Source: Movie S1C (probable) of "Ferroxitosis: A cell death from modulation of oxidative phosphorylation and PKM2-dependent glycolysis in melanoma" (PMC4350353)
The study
The authors treat cultured human melanoma cell lines with menadione, a redox-cycling vitamin K metabolite, and test its effects on viability, mitochondrial function and energy metabolism.

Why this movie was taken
It belongs to a set of four films, two melanoma lines (MEL526, BRAF V600E; MEL103, NRAS Q61L), each with vehicle or menadione. From the file order this is probably MEL103 with vehicle, the untreated comparison; no label in the frames confirms the line or treatment, so both are unsure. Cells were pretreated with vehicle or menadione for one hour, then imaged live for two hours in the presence of TMRM. Red is TMRM, a dye that accumulates in mitochondria according to their membrane potential (signal falls if they depolarize). Single panel, one field of many cells. 41 frames; if they span the stated two hours, about 3 min apart. No printed clock or scale bar.

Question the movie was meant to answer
Does the mitochondrial membrane potential, read as TMRM signal, change over the two hours of imaging, and how do vehicle and menadione compare?

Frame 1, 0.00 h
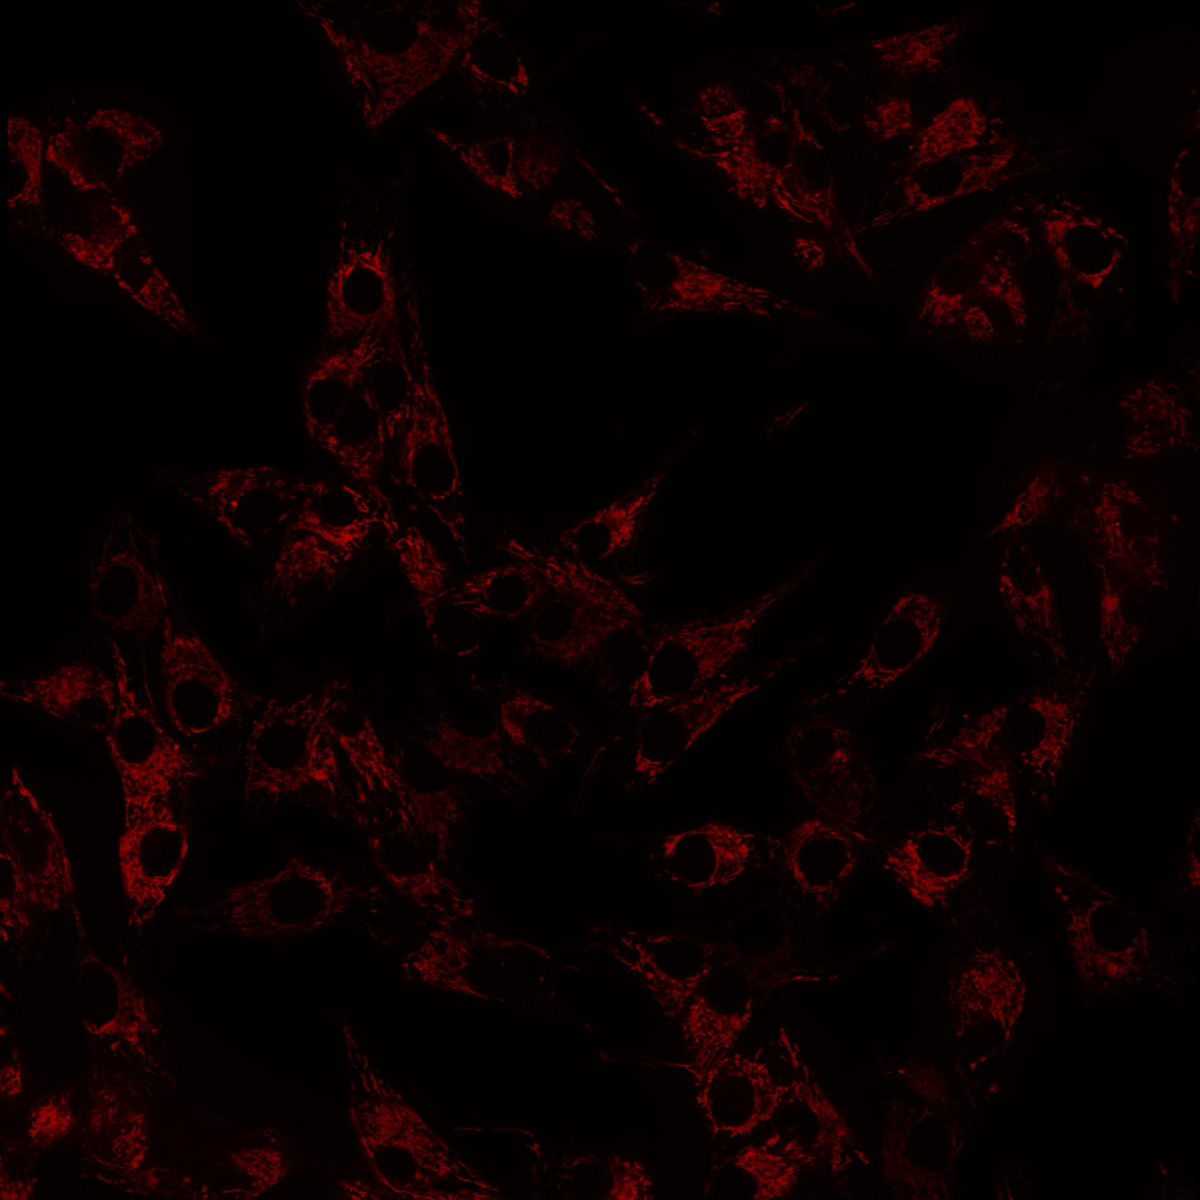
These melanoma cells hold an energized mitochondrial network at the start of imaging. Respiratory-chain complexes pump protons out of the matrix, and the resulting inside-negative potential drives ATP synthase, protein import and calcium uptake. TMRM, a permeant cation, follows that voltage into the matrix and leaks back out if it collapses. Here the dye sits in discrete threads and short rods packed around dark, dye-free nuclei and running out into the tapering processes of spindle-shaped cells. The nuclei and surrounding cytosol stay nearly empty, so the mitochondria are retaining a potential rather than spilling dye. Many mitochondria are elongated, with little sign of the swollen, rounded fragments that often accompany severe stress.

Neighbouring cells differ in brightness, which could reflect real differences in potential, mitochondrial density or dye loading, or how much of each cell lies in the focal plane; one frame cannot separate these.

Menadione accepts electrons from cellular reductases and passes them to oxygen, generating superoxide and draining NAD(P)H and glutathione, which can end in depolarization. If this is, as probably, the vehicle-treated MEL103 film, it asks whether untreated cells hold their TMRM for two hours, the baseline against which any menadione-induced loss must be judged.

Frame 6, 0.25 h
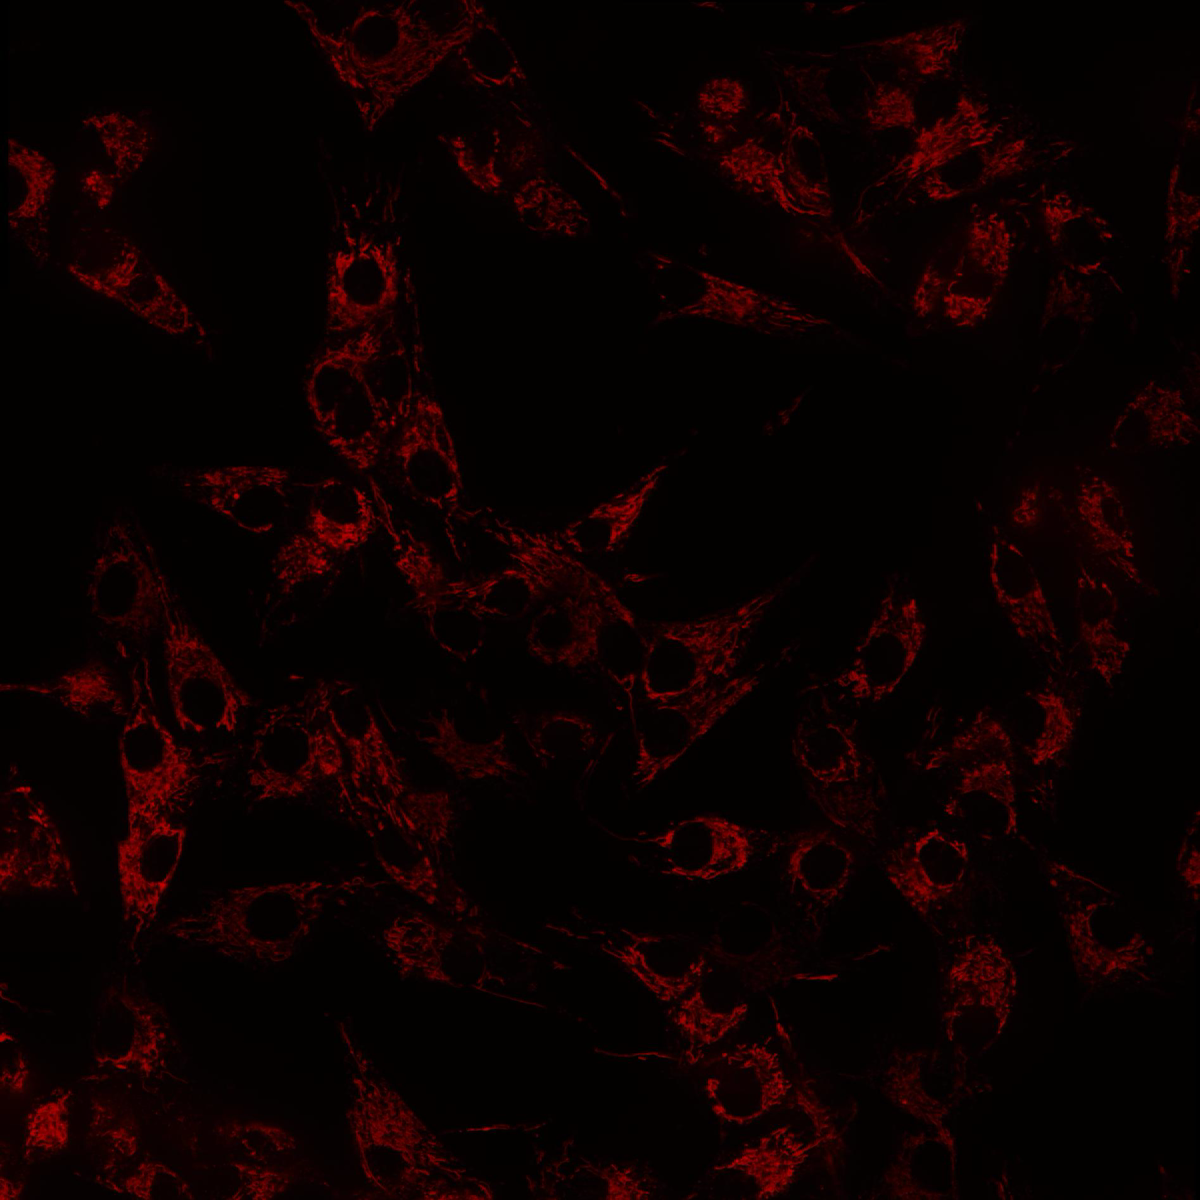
The melanoma cells keep their mitochondria energized through these first 15 minutes, and TMRM keeps building up in them. It stays in crisp threads around dye-free nuclei with no spill into the cytosol; because TMRM leaks out when the potential falls, proton pumping is evidently keeping pace with ATP synthesis and leak. Mitochondrial signal is up about 14% across the field. Most of that comes in one step between 0.15 and 0.20 h, when the image also sharpens slightly, so focus probably contributes; dye still equilibrating into the cells could supply the rest. It is not evidence of hyperpolarization.

Positions change too. In one cell of the crowded group, scattered perinuclear clumps gather into denser masses, and a neighbour's nearly complete perinuclear ring breaks into an open arc, though movement through the optical section could contribute. At the upper left, cells that were touching begin to draw apart. Mitochondria still line up along narrow processes, probably following microtubules carried by kinesin and dynein. Such motility fits living, crawling cells and the probable vehicle condition, but does not prove it.

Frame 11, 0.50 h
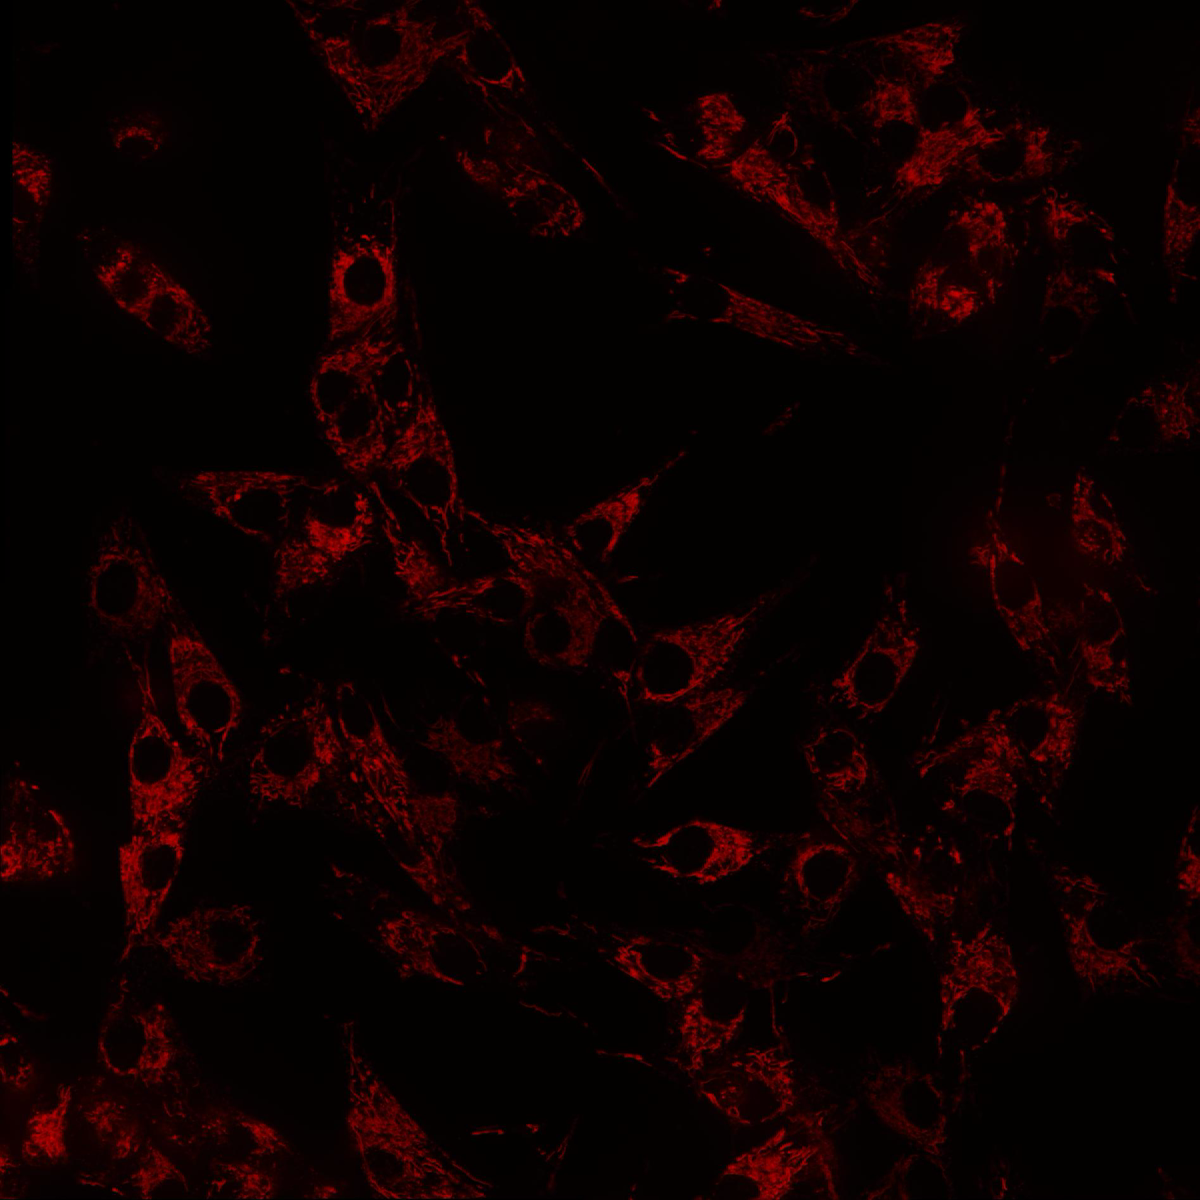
The melanoma cells hold their mitochondrial potential while a few abruptly change shape, and TMRM continues to accumulate: mitochondrial signal is now about 25% above the start, rising in small steps as if the dye were still loading. The clearest shape change is a spindle cell in the lower left group, which pulls in one long process between 0.35 and 0.40 h and becomes a compact oval, its nucleus shifting away from the lost process. A recoil within about 3 minutes probably reflects adhesions releasing under actomyosin tension, as in other crawling cells. Its mitochondria are carried in with the cytoplasm and look shorter and more granular, but still hold TMRM, so retraction did not require depolarization.

At the upper left, a tapered cell parts from its neighbours and shortens into an isolated oval with two dark nuclear areas, while the cell above it shrinks to a faint crescent. Farther down, a small cell loses its thin process within one frame, rounds up, then blurs and almost disappears by 0.50 h, perhaps lifting out of the optical section, detaching or entering mitosis; local depolarization or death cannot be excluded.

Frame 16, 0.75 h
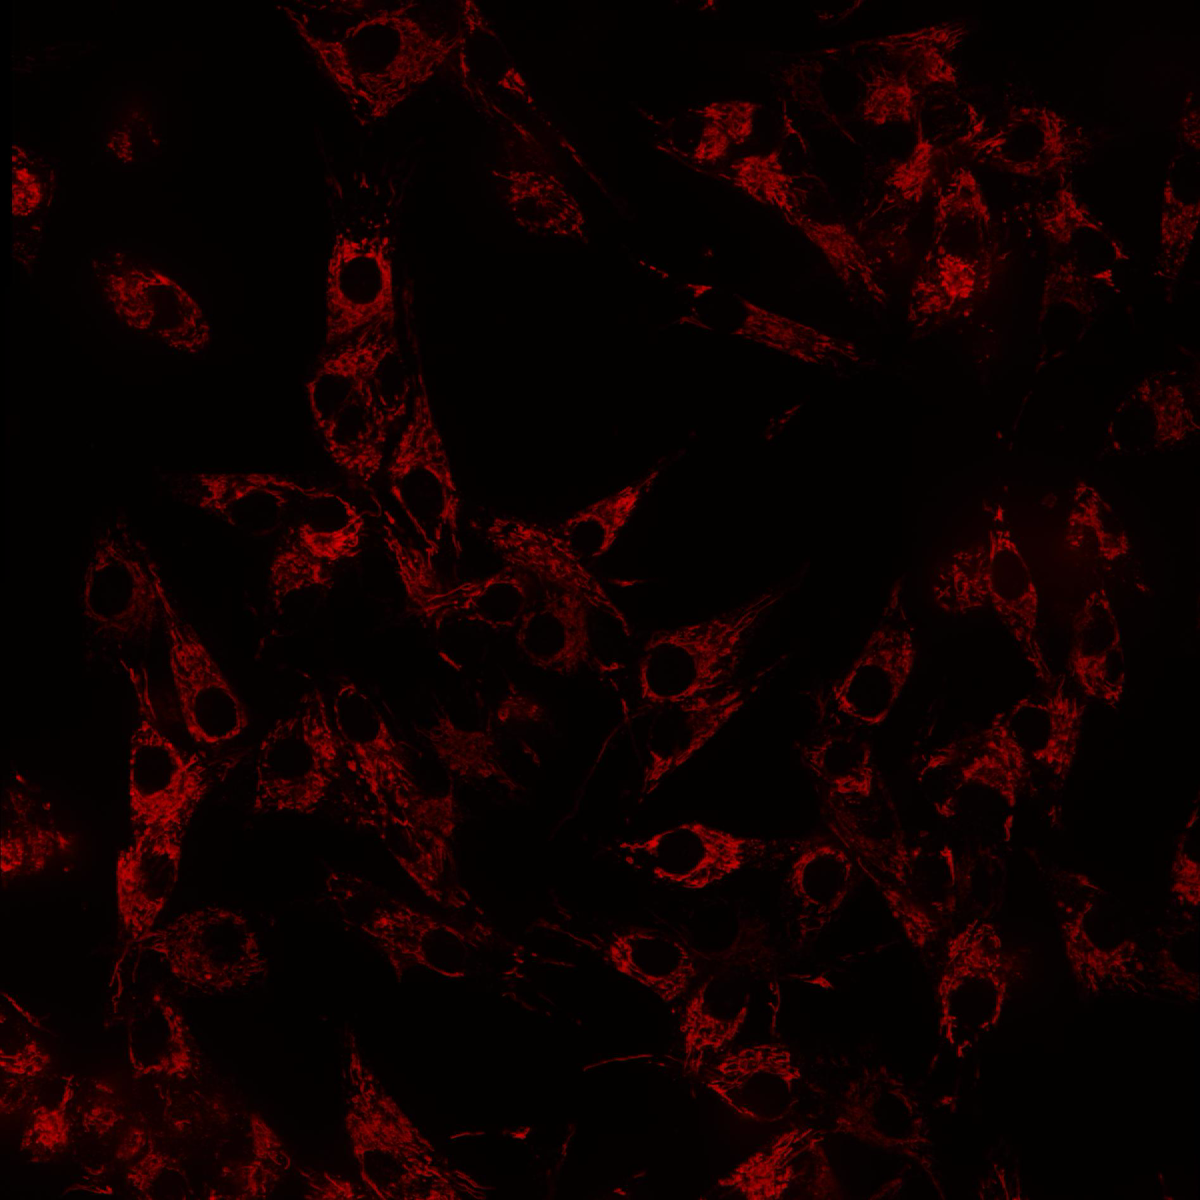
The melanoma cells still hold their mitochondrial potential at 45 minutes: TMRM is confined to threads and granules, and mitochondrial signal has kept climbing to about 37% above the start without the nuclei filling in. A smooth rise shared by most cells looks more like continued dye uptake than a local metabolic event. Several cells keep remodelling. In the crowded upper right group, a cell whose mitochondria formed two separate clumps becomes more elongated over about 10 minutes: a dark nucleus comes into view with mitochondria along its flanks, and the lower clump condenses into a dense mass beside it. Probably the cell is respreading and gathering organelles near its microtubule-organizing centre, although tilting through the optical section could contribute.

Below this group, a spindle cell's long, thin process gradually loses most of its visible mitochondria, leaving a short bright stub at the cell body. Retraction, transport inward or lifting out of focus would all fit. A granular mitochondrial patch beside it expands, probably a neighbour spreading into the focal plane.

The faint crescent near the upper left edge now appears as a few TMRM-retaining granules, so that cell has not fully depolarized.

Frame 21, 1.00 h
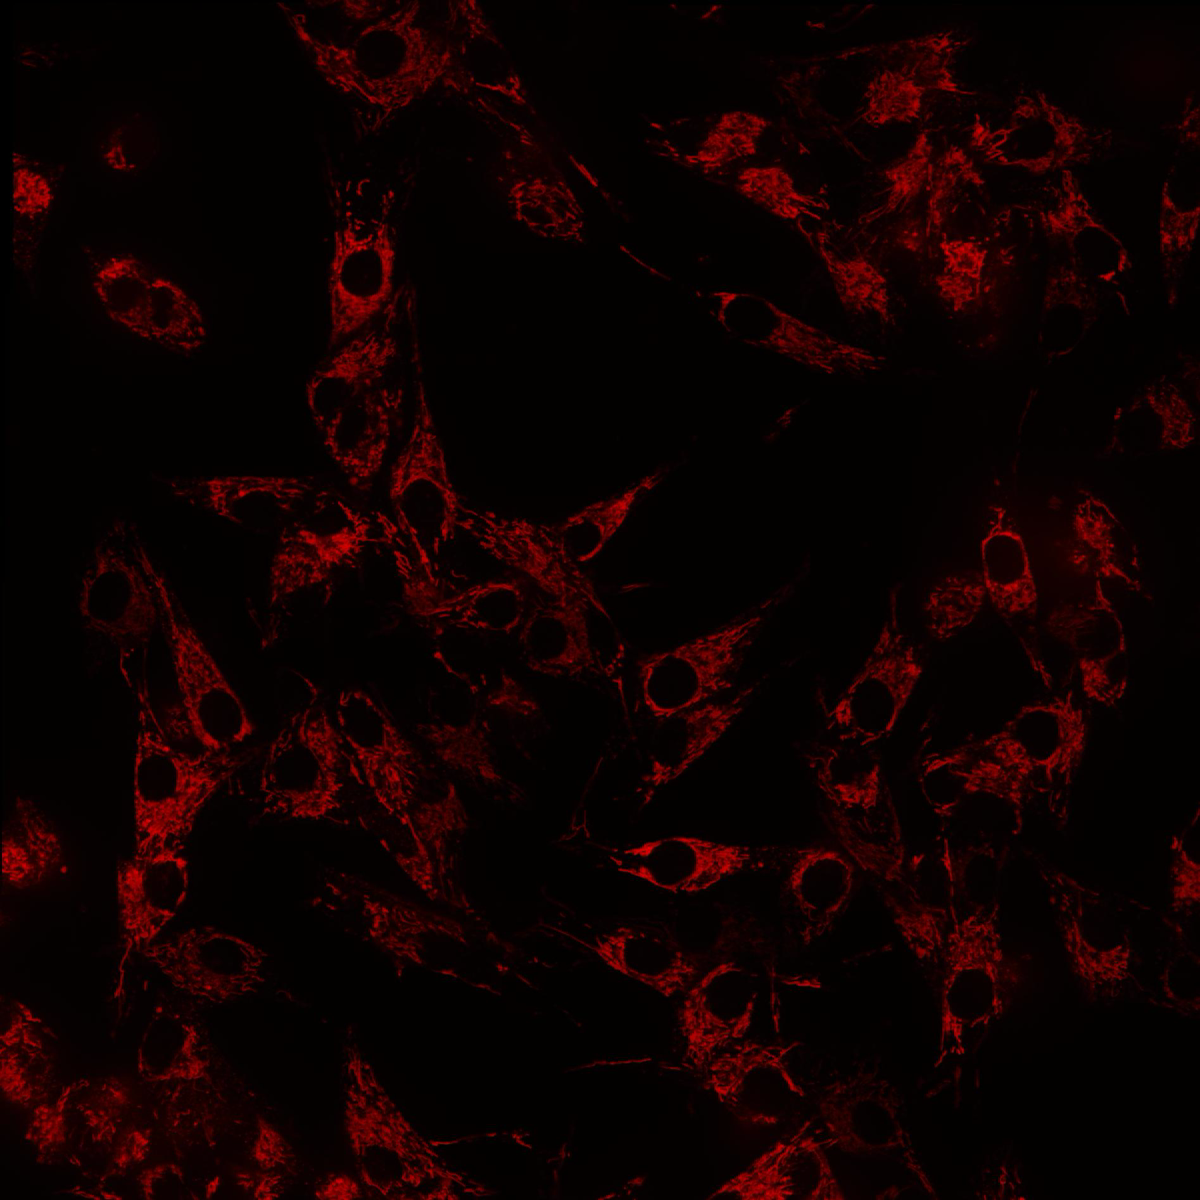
The melanoma cells reach the halfway point with their mitochondria still polarized and carrying about half again as much TMRM as at the start. Signal stays in threads and granules and nuclei stay dark, so the added dye is going into the matrix. Individual cells differ in how much they have gained, which argues against a uniform change in detection, but loading, warming of the sample or a true rise in potential cannot be separated here.

The spindle cell nearest the crowded group advances along its long axis toward the lower right. Its nucleus and the aligned mitochondria ahead of it shift together, with only a thin mitochondria-bearing strand behind, as expected if the cytoskeleton moves nucleus and organelles as a unit. Farther down, a second spindle cell's mitochondria draw into a sharp rim around the nucleus and a cap beneath it, probably as the cell body shortens.

In the crowded group, one elongated mitochondrial band condenses into a compact clump with trailing threads. The nucleus that had come into view nearby is obscured again, so that cell's apparent respreading may have been partly tilt or overlap. The upper-left remnant is smaller but still holds TMRM.

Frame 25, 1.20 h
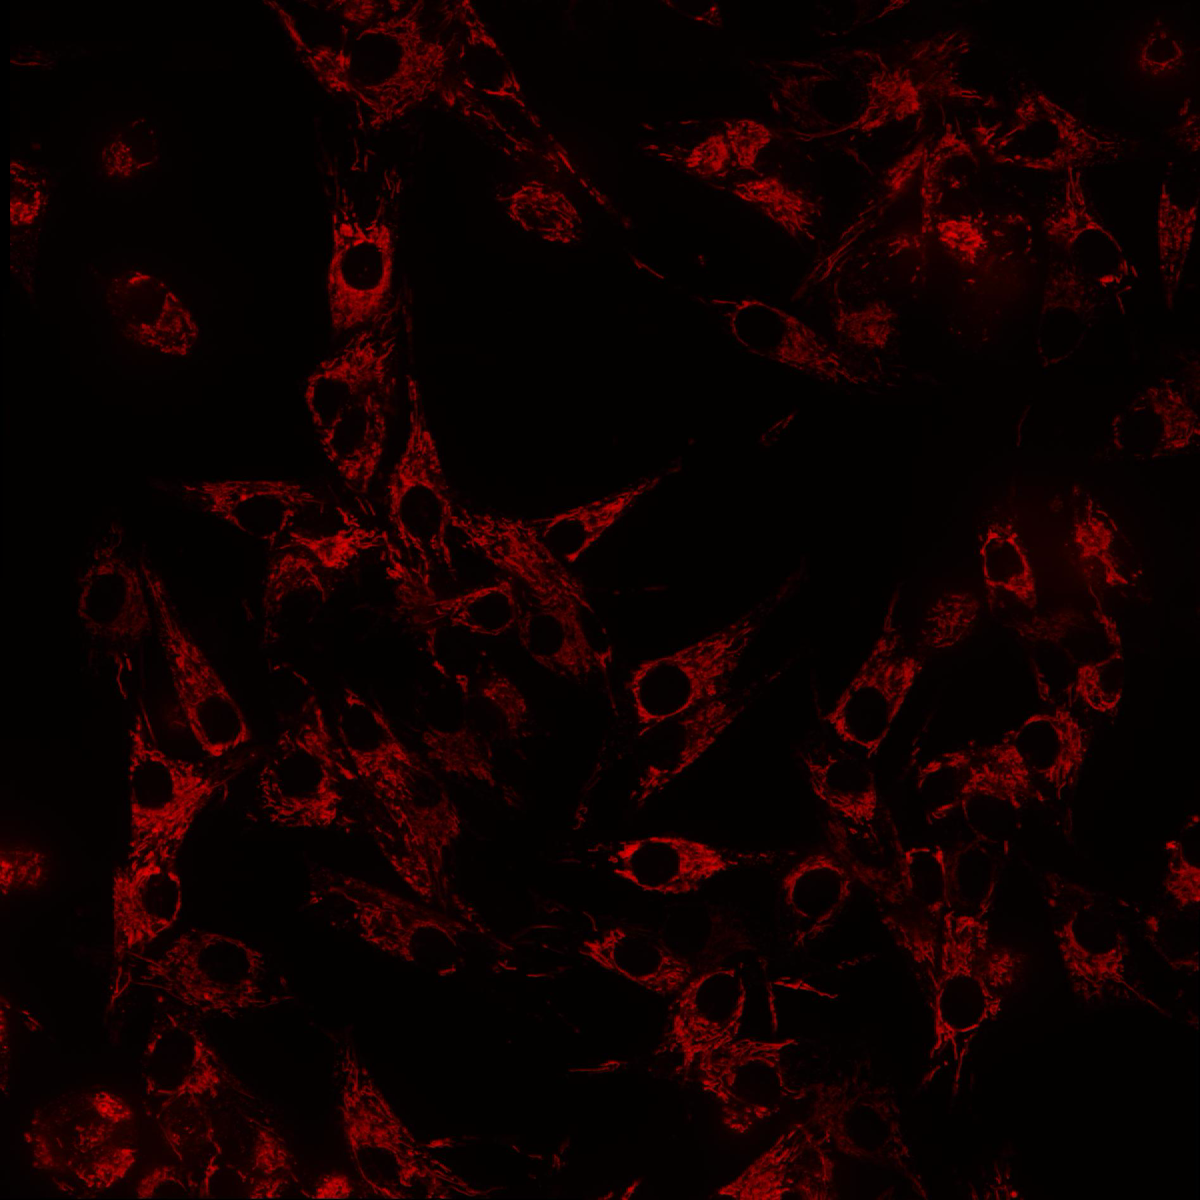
The melanoma cells keep their mitochondria polarized through 1.20 h, and the rise in TMRM pauses: signal has stayed near its 1.00 h level apart from a dip of about 4% at 1.10 h that recovers in the next frame, too brief and uniform to be a cellular response. A plateau is what a dye approaching equilibrium would give.

In the crowded group, long, nearly parallel mitochondria appear along a narrow diagonal strip by 1.10 h and stay there. A cell has probably stretched a process between its neighbours, although an existing process could have entered the optical section. The dense mitochondrial mass beside this strip dims and ends up nearer the advancing spindle cell; displacement out of focus could explain that, but local depolarization is not excluded. Beyond the group, in the upper right corner, a small ring of TMRM-bright mitochondria emerges from haze from 1.05 h, probably a rounded cell coming into focus.

The isolated oval cell changes abruptly between 1.15 and 1.20 h: it becomes more compact, with mitochondria concentrated on one side of a single obvious dark region. Contraction or tilting is likelier than nuclear fusion.

The upper-left remnant now shows a faint mitochondrial arc beside its granules, so its earlier shrinkage was not progressive loss.

